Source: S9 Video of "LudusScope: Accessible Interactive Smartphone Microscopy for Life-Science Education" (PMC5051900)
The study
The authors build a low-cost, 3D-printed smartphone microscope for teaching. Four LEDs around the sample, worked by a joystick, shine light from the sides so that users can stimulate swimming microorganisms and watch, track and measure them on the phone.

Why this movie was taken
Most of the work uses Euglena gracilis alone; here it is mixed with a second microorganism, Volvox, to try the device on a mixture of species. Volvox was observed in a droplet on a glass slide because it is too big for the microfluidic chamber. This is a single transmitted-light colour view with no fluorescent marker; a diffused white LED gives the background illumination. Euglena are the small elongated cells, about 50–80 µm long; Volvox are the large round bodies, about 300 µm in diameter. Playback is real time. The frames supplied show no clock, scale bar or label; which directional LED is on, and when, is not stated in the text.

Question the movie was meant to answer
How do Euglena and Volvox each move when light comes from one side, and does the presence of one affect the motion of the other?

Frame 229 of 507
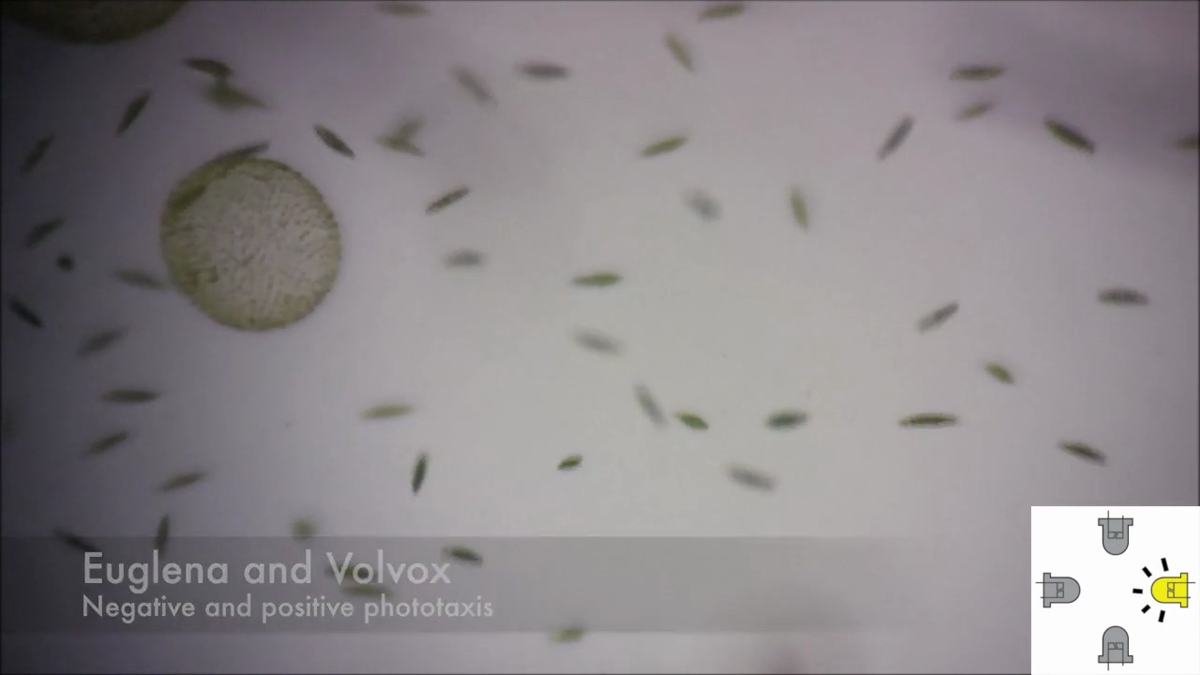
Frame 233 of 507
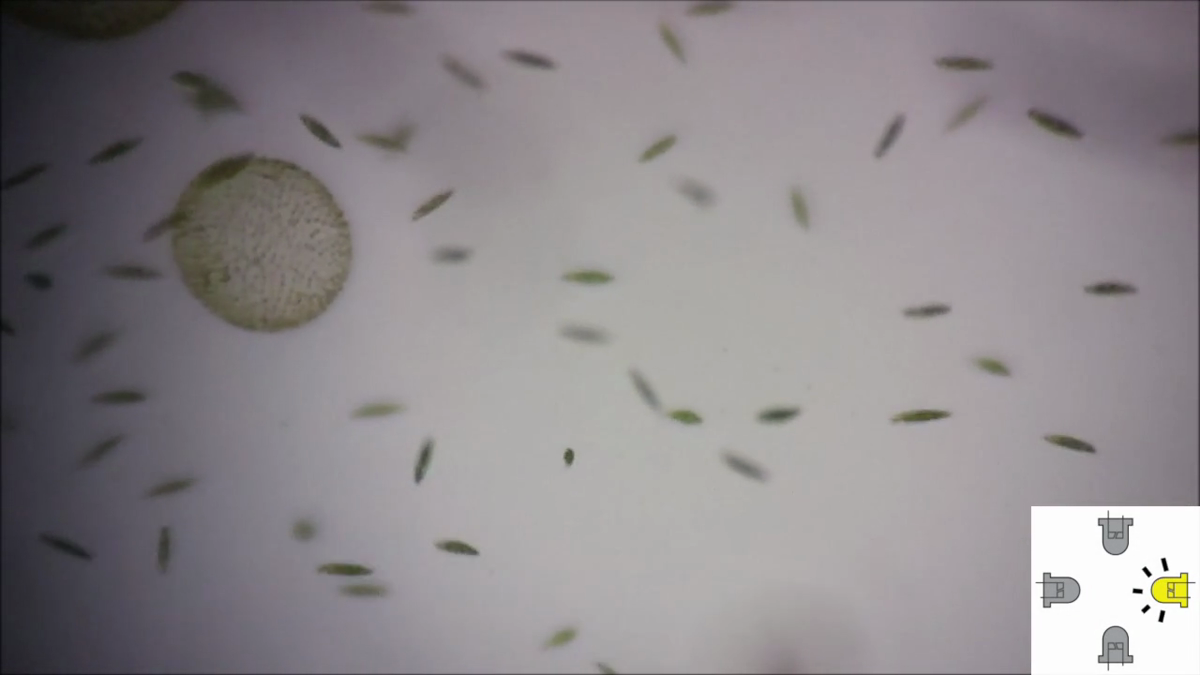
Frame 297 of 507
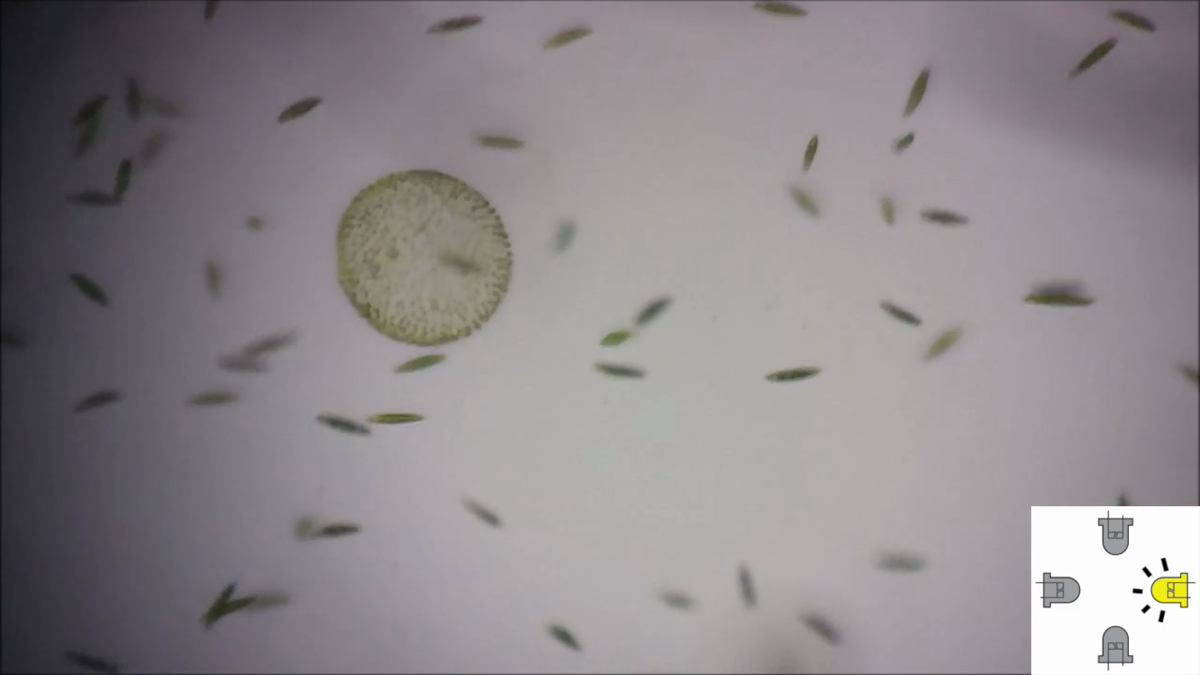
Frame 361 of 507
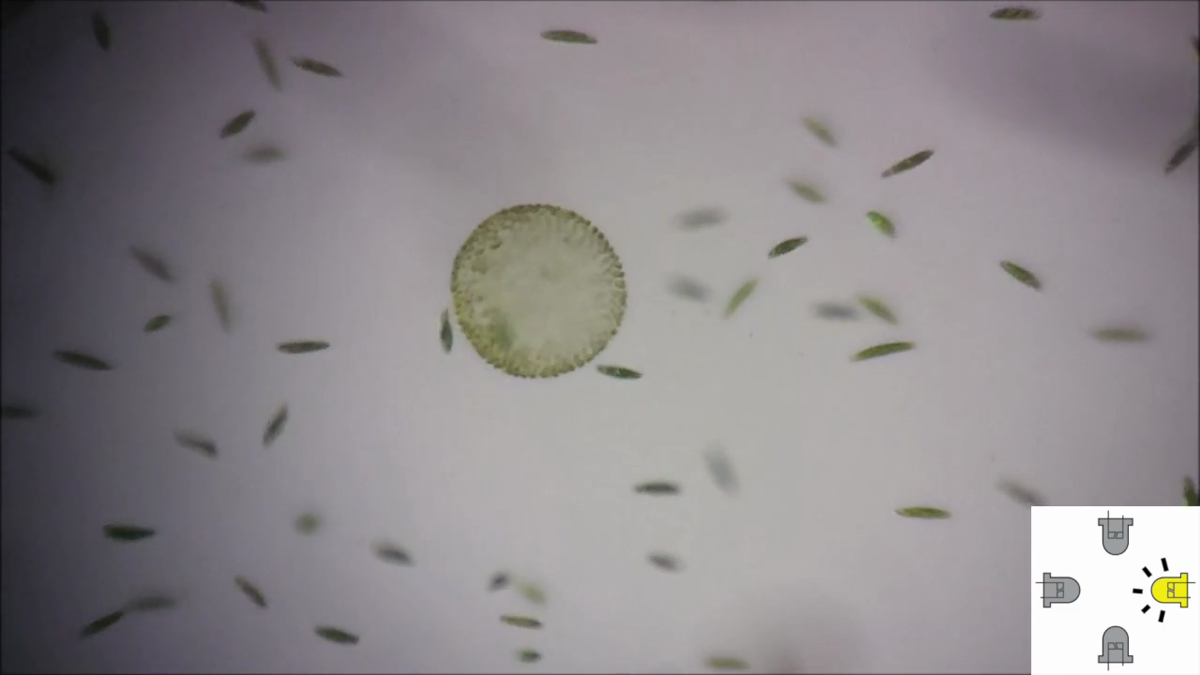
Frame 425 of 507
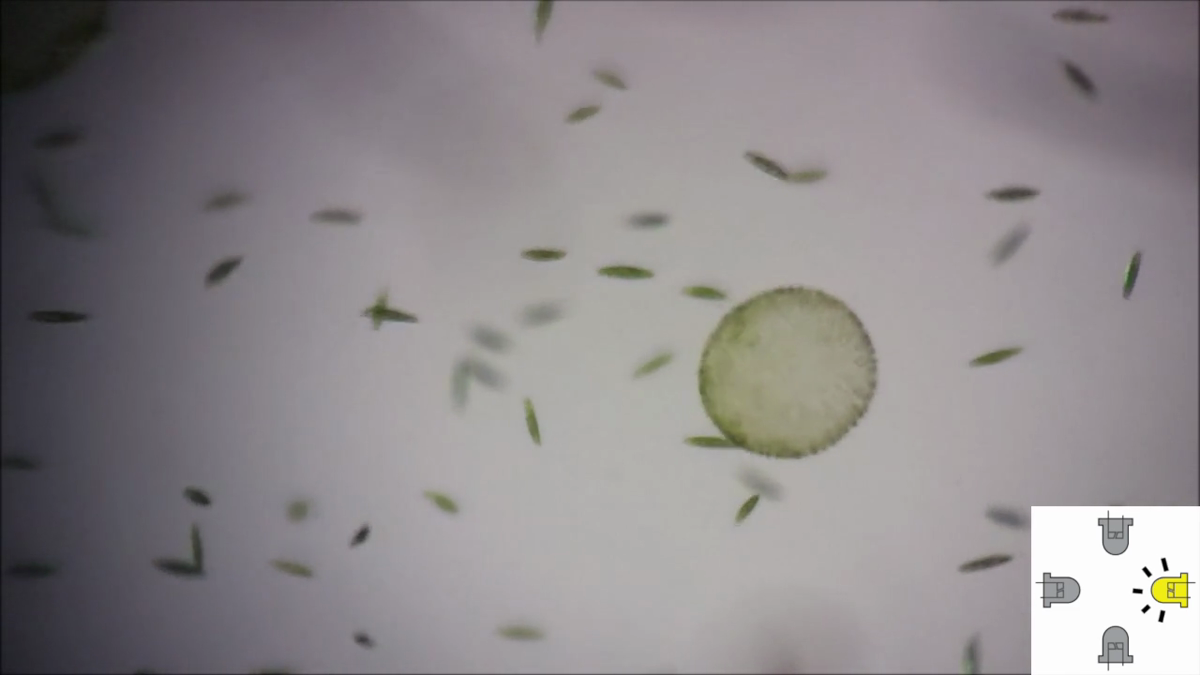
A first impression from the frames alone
Euglena stall, turn steep or tip end-on ahead of the approaching Volvox before the rim reaches them. Seen: two Euglena that had been retreating from the lamp turn off the light axis, nearly stop side by side in the colony's path (about 275-347) and become short or disc-like before or as the rim arrives. Another lies along the axis at about 391, is steep by 405 and disc-like by 420 as the colony draws level. The notes record similar slow or reorienting cells ahead of the colony at 151-215. The notes treat speed-up beside the colony as the main interaction; a slow, reorienting zone in front may be a second one. Inference: water pushed lampward ahead of the colony would cancel the Euglena's retreat and could rotate them, or the cells may respond actively to shear. Chance stalls also occur away from the colony, so enrichment is not shown.

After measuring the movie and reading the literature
Euglena stall ahead of Volvox: no excess found
Three Euglena do turn, slow or point end-on in front of a swimming Volvox, but tracked Euglena ahead of the colony were slow, short or steep about as often as those far away, so this one movie does not show a special stalling zone.

The deciding tests come first. Passive beads and a stopped colony could not be examined, and the depth of each Euglena is unknown. What could be tested is whether turning, slowing and end-on cells are commoner ahead of this one colony than elsewhere. They were not, within the limits below.

The events are there. All three named Euglena turn off the light axis and become short or end-on near the Volvox. They begin at 2.5-3.9 colony radii from its centre, and the first had made the same turn at 5.9 radii some 50 frames earlier. The first two fall in a stretch when the whole population slowed: far from the colony, median retreat fell from 1.9 to 1.0 px/frame and then recovered to 2.75. In that period 27% of 37 far tracks were stalled for much of the time. The third cell's speed is uncertain, because five duplicate frames fall on its turn, but its rotation is plain.

In the colony's moving frame, 51 tracks ahead within 2.5 radii were slow in 10% of cell-frames, foreshortened in 8% and steep in 16%; for 191 far tracks the values were 12%, 8% and 16%. Against 400 displaced mock colonies nothing ahead stood out. On the colony's path at 1.05-1.6 radii, 9 of 16 tracks kept a normal retreat; mean change was +0.16 px/frame [-0.61, 0.79]. The same measurement finds the backward sweep beside the colony, -2.1 [-3.6, -0.6], which the authors' caption points to.

Several numbers lean the other way. Seven of those 16 tracks were slow; three are late fragments of the named cells and two were slow before arriving. Onsets of slowing were nominally more frequent ahead (3 events, 3.8 vs 2.2 per 1000 frames). Within 1.6 radii Euglena turned faster ahead (3.1 vs 2.3 degrees per frame), but also beside and behind; image merging there was not ruled out. Fifteen tracks at the leading corner show an outward push, +1.05 [0.29, 1.61]. A doubling of stalls is not excluded.

In S5, without Volvox, 32 of 91 Euglena tracks become foreshortened, and one turns end-on on the spot. Light-driven turning and on-site rotation are published; that they cause these events is inference. The stalls are real, but a stalling zone ahead of the colony is not supported.

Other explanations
1. Water pushed lampward cancels the retreat (first reader), about 8%. For: expected close ahead of a moving body; 231 and the late A and B fragments are slow. Against: mean +0.16 [-0.61,0.79]; 9 of 16 on-axis tracks not slowed. A weak push on in-plane cells is not excluded.
2. Active response to shear, touch or shadow, about 2%. Against: onset at 2.5-3.9R and no excess of slow or steep time. No direct test.
3. Small add-on close to the rim: outward push and extra turning, about 40% and compatible with the best explanation. For: outward velocity at the leading corner +1.05 [0.29,1.61], 15 tracks; turn rate 3.12 vs 2.28 deg/frame. Against: turning raised all round the rim, and in a check cells there can merge with the colony image, which could inflate angle noise; not checked.
4. Bulk lampward flow as the cause of the slow phase, about 25%. For: end-on far cells drift near 0 at 247-294 and at -1.4 in 343-366 (1-5 tracks per bin). Against: the colony did not speed up then (2.63 to 1.97).

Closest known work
Nearest: PMC5051900 (source, opened in passages): same movie, says Volvox flow affects nearby Euglena; no zone in front and no counts.
PMC11588070 (opened in passages): Euglena alone switches between swimming and turning beats; negative phototaxis by helical klinotaxis, localized spinning. Same turning; no second organism.
PMC5325543 (opened in passages): Euglena alone, on-site rotation and run-and-tumble in strong blue light. Same kind of stall; no colony.
PMC5070036 (opened in passages): squirmer model of Volvox swimming and flow; no other swimmer.
Searches for Euglena with Volvox or small swimmers deflected by a large one gave no mixed-species measurement. What is left as new: only an unreplicated hint of outward push and extra turning close to the rim.

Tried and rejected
- A check gave no output and a check had a syntax error; both replaced.
- First tracking lost cells merged with the colony; redone with the colony masked, same conclusion for slow, short and steep fractions.
- Correction to my first report: there are six duplicate frames, not seven: one near frame 88 and five at about 392-405 (counted). The five fall on cell C's turn. They make its frame-to-frame speed there unreliable, but not its body angle (9° to 75-80°), seen directly. A and B are unaffected.
- Background brightness steady at 173-174.
- All cells, darker half, and 261-434 only: no significant excess ahead; the highest was shortness 0.21 vs null 0.12 [0,0.28] in the darker half.
- End-on cells as flow tracers: too few.
- S5 slow fractions (0.20-0.31) are not comparable in size: other chamber, lamps and threshold, and some cells look stuck.

